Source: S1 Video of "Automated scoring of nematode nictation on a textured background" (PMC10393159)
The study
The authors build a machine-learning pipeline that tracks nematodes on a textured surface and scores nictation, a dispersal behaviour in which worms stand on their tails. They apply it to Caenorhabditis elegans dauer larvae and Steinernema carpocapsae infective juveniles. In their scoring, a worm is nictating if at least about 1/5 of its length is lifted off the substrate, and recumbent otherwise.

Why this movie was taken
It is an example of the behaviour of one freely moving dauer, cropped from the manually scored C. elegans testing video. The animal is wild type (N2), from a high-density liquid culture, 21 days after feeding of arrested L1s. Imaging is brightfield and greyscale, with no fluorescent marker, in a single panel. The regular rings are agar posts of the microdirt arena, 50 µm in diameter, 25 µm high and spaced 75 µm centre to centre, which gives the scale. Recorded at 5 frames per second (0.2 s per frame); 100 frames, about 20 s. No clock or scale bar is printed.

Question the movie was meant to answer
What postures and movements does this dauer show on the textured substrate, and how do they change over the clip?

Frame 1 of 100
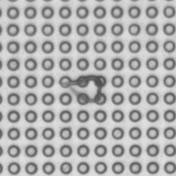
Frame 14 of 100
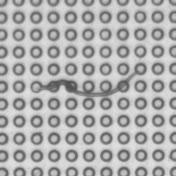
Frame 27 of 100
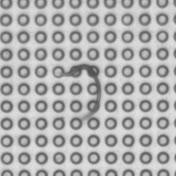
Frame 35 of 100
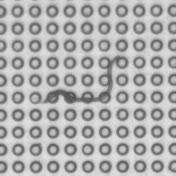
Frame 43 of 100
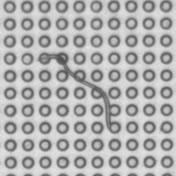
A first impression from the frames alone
Waving in air appears about twice as fast as crawling in the same animal. Frames and notes: while the tail is anchored, sweeps of the front peak roughly 0.6-1 s apart. In the final crawl, the posture at frame 86 recurs at about frame 95, frame 88 at about 97, and frame 91 at about 99-100, so one crawling cycle takes about 1.6-1.8 s. Established: C. elegans bends faster when external load is low (swimming) than when it is high (crawling). Inference: lifting the front out of the water film may unload it mechanically, so nictation could be the low-load end of the same continuous gait, tuned by proprioception, rather than a wholly separate motor programme. The sweeps are irregular, and 5 frames per second samples them coarsely.

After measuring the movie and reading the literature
Air-waving head reverses more often, without a beat
In one 20-second clip of one worm, the head waving in air turns back about twice as often as in a crawl cycle but shows no regular beat, and when the same worm waves its lifted tail the beat is as slow as crawling, so the clip does not show that waving is a speeded-up crawl.

First, what this clip cannot settle. The proposed cause, lower load on a raised body, needs faster filming, altered load, mutants and more animals. None is available, and there is no second movie. Everything here concerns one dauer filmed for 20 s.

A dauer standing on its tail is freed from much of the drag of crawling, so one may ask whether waving is the crawl speeded up. I removed the post lattice, placed all frames in one arena frame and followed both tips.

Part of the observation holds. In the final crawl the posture returns after eight to nine frames in 6 of 6 start frames, about 1.8 s, close to the 0.5 Hz known for worms on agar. While perched, the head turns back about every 1.0 s (0.9-1.4 s by threshold). Nine of 11 head half-cycles last under four frames, against none of three for the waving tail (p = 0.014), and the head tip moves about three times as fast as in crawling.

What is missing is a beat. None of six head traces repeats itself beyond what random motion gives (p = 0.25-0.99), and random motion of matched persistence yields a similar apparent period. A regular 0.6-1.2 s wave would probably have been found (power 0.80-1.0), but a sloppy one would often be missed (0.15-0.56). The same test also fails to reach significance on the short crawl (p = 0.107), which therefore rests on posture recurrence. So head waving here is fast and irregular; it has no established frequency to compare with the crawl.

The clip holds one useful comparison. The authors note that the worm lifts and waves its tail in frames 45-63. That tail beats every 1.87 s, as in the crawl (p = 0.036). Lifting alone did not speed this body end. The comparison is weak: three half-cycles, with the rest of the body still loaded, and it may be backward undulation with the tail raised.

My reading, at about 65%, is an irregular sweep of the free head rather than a doubled crawl wave. That it is three-dimensional, and used for search, is inferred from foreshortening. A load effect (15%) or a jittery head rhythm (20%) remains possible.

The source text, figures and supplement examined report no bend frequency. The nearest opened paper, PMC2430527, shows that environment changes bend rate in swimming worms; whether swimming and crawling share a gait is disputed. What remains new is a rough reversal rate from a single animal.

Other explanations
1. Load-dependent speed-up of one common gait (first reader). For: head half-cycles shorter than tail (p = 0.014), faster tip, known swim/crawl effect. Against: no regular wave found (0 of 6 traces); lifted tail beats at crawl rate (1 of 1 comparison); load neither varied nor measured. About 15%.

2. A real but jittery fast head rhythm, unrelated to load, such as active head swinging specific to nictation. For: frequent reversals; test power only 0.15-0.56 for such a rhythm. Against: nothing in the clip identifies it. About 20%.

3. Undersampling. For: half-cycles of 1-2 frames, tip steps up to 333 um. Against: well-sampled slow stretches, frames 15-19 and 29-32. May add to the irregularity of any of the above; the rate would then be unknown, not doubled.

4. Posts shape the crawl. For: staircase body along post rows; PMC2430527 shows that posts change bend rate. Against: the tail, off the posts along its free part, keeps the same period. Effect on rate untested.

5. Tail waving is backward undulation with the tail raised. For: crawl-like rate, tail end leading, then a turn. About 60% as an account of frames 45-63; it would weaken the tail as a test of load.

6. Tracking artefact. Against: anchor stable to a few pixels, result unchanged across pivots and after dropping the folded frames 1-5. Below 5%.

Rivals 1, 2 and the best explanation compete; 3-6 can co-exist with them.

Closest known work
NEAREST opened: PMC2430527. It gives about 0.5 Hz on agar, 1.5 Hz swimming and 1.92 Hz in a buffer-filled agar post array. Same: environment changes bend rate, and the agar rate is close to the 0.5-0.55 Hz crawl here. Differs: worms about 900 um long in liquid, no dauers, no waving in air. Left as new: only a rough reversal rate for one nictating dauer against its own crawl and tail waving.

PMC10393159 (source, opened): labels the same segments, no frequency.

PMC4277086 (opened): higher frequency in low viscosity; single-gait debate. It cites Berri 2009 (PMC2714959) and Fang-Yen 2010 (PMC2996700), which were tried and not available.

PMC10939432 (opened): argues swimming and crawling are categorically distinct, so the single-gait premise is disputed.

PMC10899629 (opened): nictation depends on IL2 and RIG with dauer-specific wiring; no waving frequency in the passages read.

Searches found no open paper measuring nictation waving rate against crawling; closed papers were not checked.

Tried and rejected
The first lattice subtraction had a phase-sign error and was redone. My first report leaned on the autocorrelation test finding the crawl rhythm; with a proper null the 15-frame crawl does not reach significance (p = 0.107), so that statement is withdrawn and the crawl rests on posture recurrence. I had also not tested half-cycles directly; that test favours the first reader (p = 0.014) and is now reported. I compared AR1 noise at a 30 deg threshold with the 20 deg period; the like-for-like value is 1.24 s. The crawl spectrum (R2 0.88, null 0.83) is barely above its null with under two cycles, so it is not used. Whole-image self-similarity was too sensitive to foreshortening. Skeletons fail on self-overlapping frames 78-85, which were left out; tips in frames 1-2 were set by hand and the main tests exclude frames 1-5.

